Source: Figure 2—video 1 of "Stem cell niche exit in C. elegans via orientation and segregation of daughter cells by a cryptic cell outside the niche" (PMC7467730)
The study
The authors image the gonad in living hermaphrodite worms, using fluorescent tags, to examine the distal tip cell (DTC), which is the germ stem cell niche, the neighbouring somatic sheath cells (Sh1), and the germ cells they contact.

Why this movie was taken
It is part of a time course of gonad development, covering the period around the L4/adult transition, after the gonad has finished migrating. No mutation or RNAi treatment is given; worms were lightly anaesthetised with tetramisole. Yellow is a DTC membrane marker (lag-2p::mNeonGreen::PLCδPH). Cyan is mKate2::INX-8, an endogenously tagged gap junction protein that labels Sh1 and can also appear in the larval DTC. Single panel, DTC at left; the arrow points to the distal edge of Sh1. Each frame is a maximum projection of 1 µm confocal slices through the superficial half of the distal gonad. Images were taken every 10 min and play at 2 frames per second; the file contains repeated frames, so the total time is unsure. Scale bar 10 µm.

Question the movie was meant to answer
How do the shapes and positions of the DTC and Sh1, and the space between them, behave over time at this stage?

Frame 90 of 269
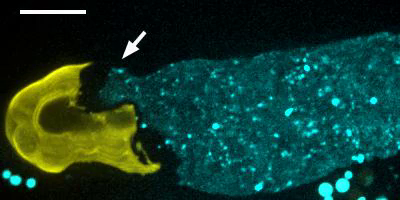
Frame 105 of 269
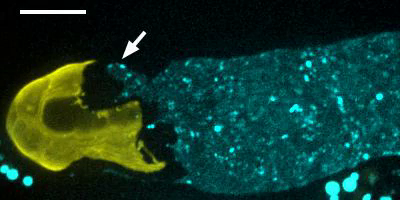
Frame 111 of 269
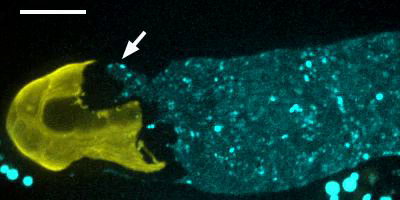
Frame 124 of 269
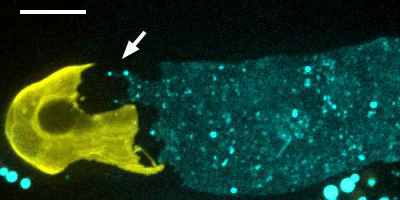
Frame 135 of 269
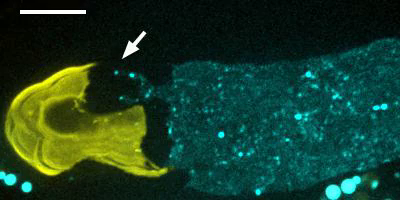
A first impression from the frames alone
A DTC lobe corner opens into a window, is reduced to one strand, thins in its middle and parts from its tip. Seen: the lower lobe corner hollows (90-111) and becomes a window bounded by a strand (124-157). The strand hooks and loses its upper link (167), leaving one curved process (186-201). That process lengthens and thins in the middle while its end stays bright (210-243). By 255-261 only a stump and a separate dim patch remain. Inference: the order suggests a niche process pulled between an anchored cell body and a moving germ line until it breaks, possibly leaving DTC membrane on the germ line or Sh1. Retraction from the tip would shorten it instead. The middle dipping below the imaged depth is the main alternative.

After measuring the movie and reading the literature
A niche cell arm seems to break
An arm of the worm's stem cell niche cell fades in its middle and seems to come apart, but it hardly lengthens and the cell's own lower edge dims at the same moments, so the arm probably slipped out of the imaged layer rather than snapping.

The test that would settle this, imaging the full depth of the gonad, cannot be run: only projections of its superficial half exist. What follows concerns one process in one animal.

The distal tip cell (DTC) caps the worm germ line and sends membrane arms proximally at the adult moult. The first reader saw one arm hollow out, thin in its middle and part from its tip, and inferred that moving germ cells pulled it until it broke.

The file holds 18 distinct images, and the claim spans 12. Much of it is in the pixels. A strand bounding a gap is visible at t6-t8 and t10-t11 and its upper link is gone by t13. The remaining arm is as bright as the DTC body until t13; its weakest point then falls to 0.40, 0.18, 0.11 and 0.05, while the tip stays above 1 until t16. But the strand was already there at t1-t4, and the gap nearly closes at t5 and t9.

Pulling to breakage fits poorly. While the middle loses about 60% of its brightness in one step, the arm grows by about 4%, and from t13 to t17 only from 45 to 49 px; its tip stays 28-31 px from the DTC's other proximal corner. Total arm signal falls about six-fold with no gain at stump or tip. An uncut structure gives a control: the DTC's lower distal rim is steady at 14 of 14 time points, then dims at 4 of 4, starting in the same step as the arm. The hole over the DTC nucleus has just filled, and the Sh1 outline has narrowed. I infer that the gonad's lower side moved out of the imaged depth.

Several results go against that reading. The rim nearest the arm does not dim, and the final patch is not measurably wider. Hole filling and narrowing are nearly over before the fade and do not correlate with it. A bright tip needs an arched arm. The upper rim also dims somewhat. Depth is therefore the likelier cause, at about 70%, and is not shown.

The paper says the DTC stretches; its Fig 2E stops at 100 min, before the fade. Three other movies show arms that persist, over few time points. Towing by germ line flux (PMC11488634) and detached adult DTC fragments (PMC3929564) are published. A live break joining the two would be new; I give it 13-15%.

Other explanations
1. Towed, thinned and broken, leaving a DTC fragment (about 15%).
FOR: the order middle, then gap, then tip; the lower mid rim beside it does not dim; rough registration shows Sh1 moving proximally by a sum of about 26 px over t9-t17 while the distal DTC moves about 1 px net in x; detached DTC fragments exist in adults.
AGAINST: almost no lengthening during the fade; loss of total signal; the tip dims too; no evident recoil; does not explain the distal rim dimming.

2. Membrane thins or drains from the middle without a break, leaving a thread too faint to see (about 12%).
FOR: a faint thread at t15-t16.
AGAINST: no gain at tip or stump.

3. Bleaching or display scaling (about 2%).
AGAINST: values are divided by DTC body brightness, the tip stays bright for two to three time points, saturation is below 1%. Scaling does change between time points, so small brightness changes should not be trusted.

4. The patch is an autofluorescent granule (about 1%).
FOR: its raw red/green/blue of 74/127/79 is nearer to a granule (65/148/106) than to DTC (163/186/32).
AGAINST: the right-hand background is 6/61/57, which explains part of the colour, and the patch sits where the tip was one step earlier.

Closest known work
Nearest for the mechanism: PMC11488634 (opened by passages), 'hitch and tow', in which germ line flux drags the DTC cortex from a stationary cell body. Same: the pulling idea and the stage. Differs: breakage of a process was not found in the passages read.

Nearest for the outcome: PMC3929564 (opened by passages), which describes detached DTC fragments inside the adult germ line, citing earlier work. Same: DTC membrane apart from the cell. Differs: the passages read describe static anatomy and internal fragments, not one being made.

PMC10723291 (opened by passages): the DTC fragments during larval migration after Rac-pathway loss, the patch first attached by a filament. Differs: mutant or RNAi, earlier stage; otherwise wild-type animals show a single focus.

PMC12582414 (abstract only): long DTC processes become fewer and shorter with age. Differs: later age.

What would be left as new: only a live break in an animal without mutation or RNAi, which this movie does not establish.

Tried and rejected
Collapsing repeated frames left 18 real time points. The first automatic notch, tip and mass measures failed because the notch was taken from the wrong rows; a check's notch also failed at most time points, so only its tip-to-corner distance and saturation are used. Rank correlation of two depth proxies with the fade was null. The blur claim in my first draft was tested by half-maximum size and dropped. Display scaling was rejected after dividing by body brightness. Phase-correlation displacements are rough and used only for direction. Five searches found no live record of a DTC process breaking in wild type.

